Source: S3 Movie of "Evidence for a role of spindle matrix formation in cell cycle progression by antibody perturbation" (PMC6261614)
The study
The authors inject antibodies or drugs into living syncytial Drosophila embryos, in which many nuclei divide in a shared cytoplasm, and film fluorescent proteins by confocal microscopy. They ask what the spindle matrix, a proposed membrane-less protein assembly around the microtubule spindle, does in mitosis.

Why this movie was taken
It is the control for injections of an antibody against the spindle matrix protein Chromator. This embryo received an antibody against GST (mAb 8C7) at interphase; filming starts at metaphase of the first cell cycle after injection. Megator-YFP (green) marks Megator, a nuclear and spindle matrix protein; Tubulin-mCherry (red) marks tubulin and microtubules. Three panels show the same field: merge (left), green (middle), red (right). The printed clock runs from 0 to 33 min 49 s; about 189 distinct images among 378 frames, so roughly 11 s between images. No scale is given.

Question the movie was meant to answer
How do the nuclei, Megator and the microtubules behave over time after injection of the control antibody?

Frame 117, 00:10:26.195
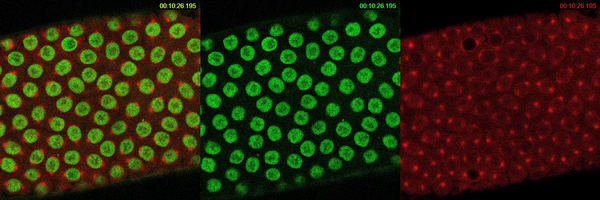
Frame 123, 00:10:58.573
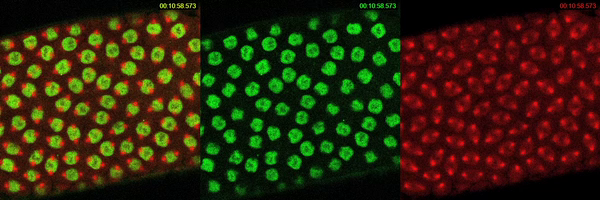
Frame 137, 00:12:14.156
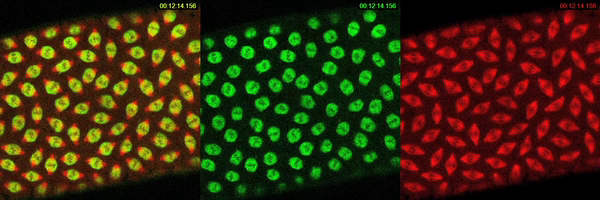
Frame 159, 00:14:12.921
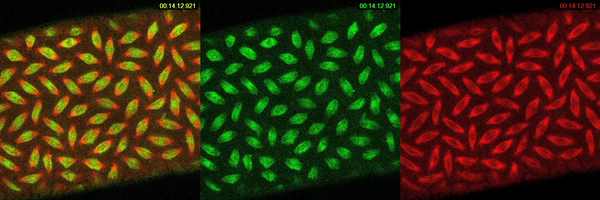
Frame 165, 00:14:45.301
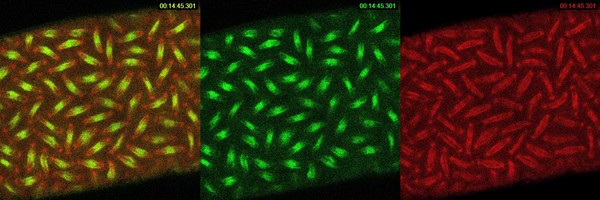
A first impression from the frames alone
Defective nuclei may descend from nuclei already late one cycle earlier. At 10:26 two nuclei still exclude tubulin after the rest have opened. The upper one had an unusually bright Megator rim from about 7:33. At its position, Megator stays broad at 14:12–14:23 and compact and bright at 15:17–15:39, when neighbours have dimmed. A bright Megator clump appears there at 17:59–18:21, and rimless nuclei that become slivers lie nearby later. Clumps also lie near the lower laggard's former position. This would be one inherited defect: late entry, late Megator release, poor daughter nuclei, then loss. Work in other fly embryos links late replication or segregation to nuclear fallout. A nucleus that enters late but is driven into anaphase by the shared cytoplasm could fail this way. Lineage is inferred from position, not tracked.

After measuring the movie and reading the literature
Late mothers only weakly predict lost nuclei
In one living fly embryo, 4 of the 11 later-dividing mother nuclei and 3 of the 48 others later lost daughters, but of the two latest mothers one lost a single daughter and the other lost none, and losses came mainly in sister pairs.

The two late nuclei are real. At frame 117 one near each margin still excludes tubulin; they open 27-28 s after the median, about 12 s behind the next interior nucleus. The upper one also has the second brightest Megator rim of 59 beforehand and the most midzone Megator late in division.

The descent inferred from position is largely wrong. Cytoplasm shifts in telophase, so I tracked mothers to their midzones and assigned daughters jointly; the assignments around the upper laggard were identical in 24 of 24 variants. It had one normal daughter and one that lost its rim and shrank. The bright clump at 18 min came from a neighbour that opened 7-8 s after the median and lost both daughters. The lower laggard had only ringed daughters, under either likely assignment. So 1 of 4 laggard daughters was lost, and 10 of 11 traced lost daughters have other mothers.

Is lateness irrelevant? No. With fates corrected for one edge nucleus that recovered, 4 of 11 mothers about 7 s or more late failed, against 3 of 48 others (p=0.018). But the cut was post hoc, 7 of 11 late mothers lost none, the full rank test gives p=0.115, lateness against neighbours p=0.127, and lateness within 40 px of the limb p=0.44 (first scoring). The rank test reaches significance only when one badly measured edge mother is dropped. Midzone Megator does not separate failing mothers on the full set (p=0.25). Position in the field could drive both lateness and loss.

The firmest pattern is that losses come in sister pairs: 4 of 7 failing mothers lost both daughters, against 0.92 expected from local reshuffling (p=0.0001; at most 0.005 in every scoring variant). This points to a fault tied to the division. Bridges or lagging chromatids are my inference; DNA was not labelled, scoring was not blind, and there is one embryo.

The paper calls this control free of observable defects, yet its Fig 3 shows the clumps and slivers unmarked. Fallout after segregation errors (PMC9507124) and loss of sister pairs after delayed telophase (PMC13197460) are published. What is left is a weak link between a mother's late opening and loss, and one nucleus in which bright rim, late opening, long Megator retention and a lost daughter coincide. None of the three other movies opened can test either. Histone-labelled control embryos, scored blind, would decide.

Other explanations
1) One inherited defect (late entry -> late Megator release -> poor daughters -> loss). For: #7 follows the sequence for 1 of its 2 daughters; 4 of 11 late mothers fail. Against: #54, equally late, 0 of 2 lost; 3 of 7 failing mothers not late; 10 of the 11 lost daughters do not come from a laggard; midzone Megator p=0.25 over all 59 (0.028 to 0.25 by variant). About 15% as a general chain; about 40% that lateness and loss share a cause in #7. 2) Wave and position: failing mothers lie nearer the limb (p=0.019 first scoring, 0.062 corrected) and lateness varies across the field, so both could follow position. Local lateness is not significant on the full set (p=0.127) but is 0.018 without #70. Real contender, about 40% as the source of the lateness association. 3) Limb optics: rimless look can be temporary, as daughter 47 shows. Against as a full account: #2 and #26 lie 66 and 57 px inside and have losses, and most scored losses shrink to slivers. About 10%. 4) Injection or light damage: cannot be excluded.

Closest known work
PMC13197460 (opened, passages): in tracked fly embryos every pairwise loss was of sister nuclei, preceded by segregation defects and a delay in telophase at all temperatures tested. Same: sister-pair loss at low frequency. Differs: histone-labelled DNA, no Megator; in the passages read I saw no test of whether the mother ENTERED mitosis late. PMC9507124 (opened, passages): lagging chromosomes in the preceding division are the proximate cause of fallout, with significantly more errors before fallout in wild-type as well as CI embryos; it cites Sullivan et al. 1990 (not opened). PMC3616919 (opened): nothing relevant at the words searched. PMC3566930 (abstract opening only): asynchrony and bridges in MOF-deficient embryos. Left as new: only a weak, post hoc association between a mother's later nuclear opening and loss of its daughters, plus the one-nucleus Megator coincidence.

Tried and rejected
First parent detection split nuclei, replaced; failed scripts at checks were rerun. Rim score alone over-calls loss where tracks slid between nuclei, so fate used image plus rim plus area; rechecking corrected daughter 47. Mothers of edge daughters 1, 2, 9 and 39 unresolved and excluded; 6 belongs to edge mother #70 with an unstable partner. Rim intensity did not separate failing mothers (p=0.14, first scoring). Spindle length did not (p 0.07-0.24). Passing lateness to the next cycle: rho 0.50, n=18, p=0.03, falling to 0.40, p=0.10 after removing position: not established. My earlier statement that opening time does not predict loss was too strong and is withdrawn.

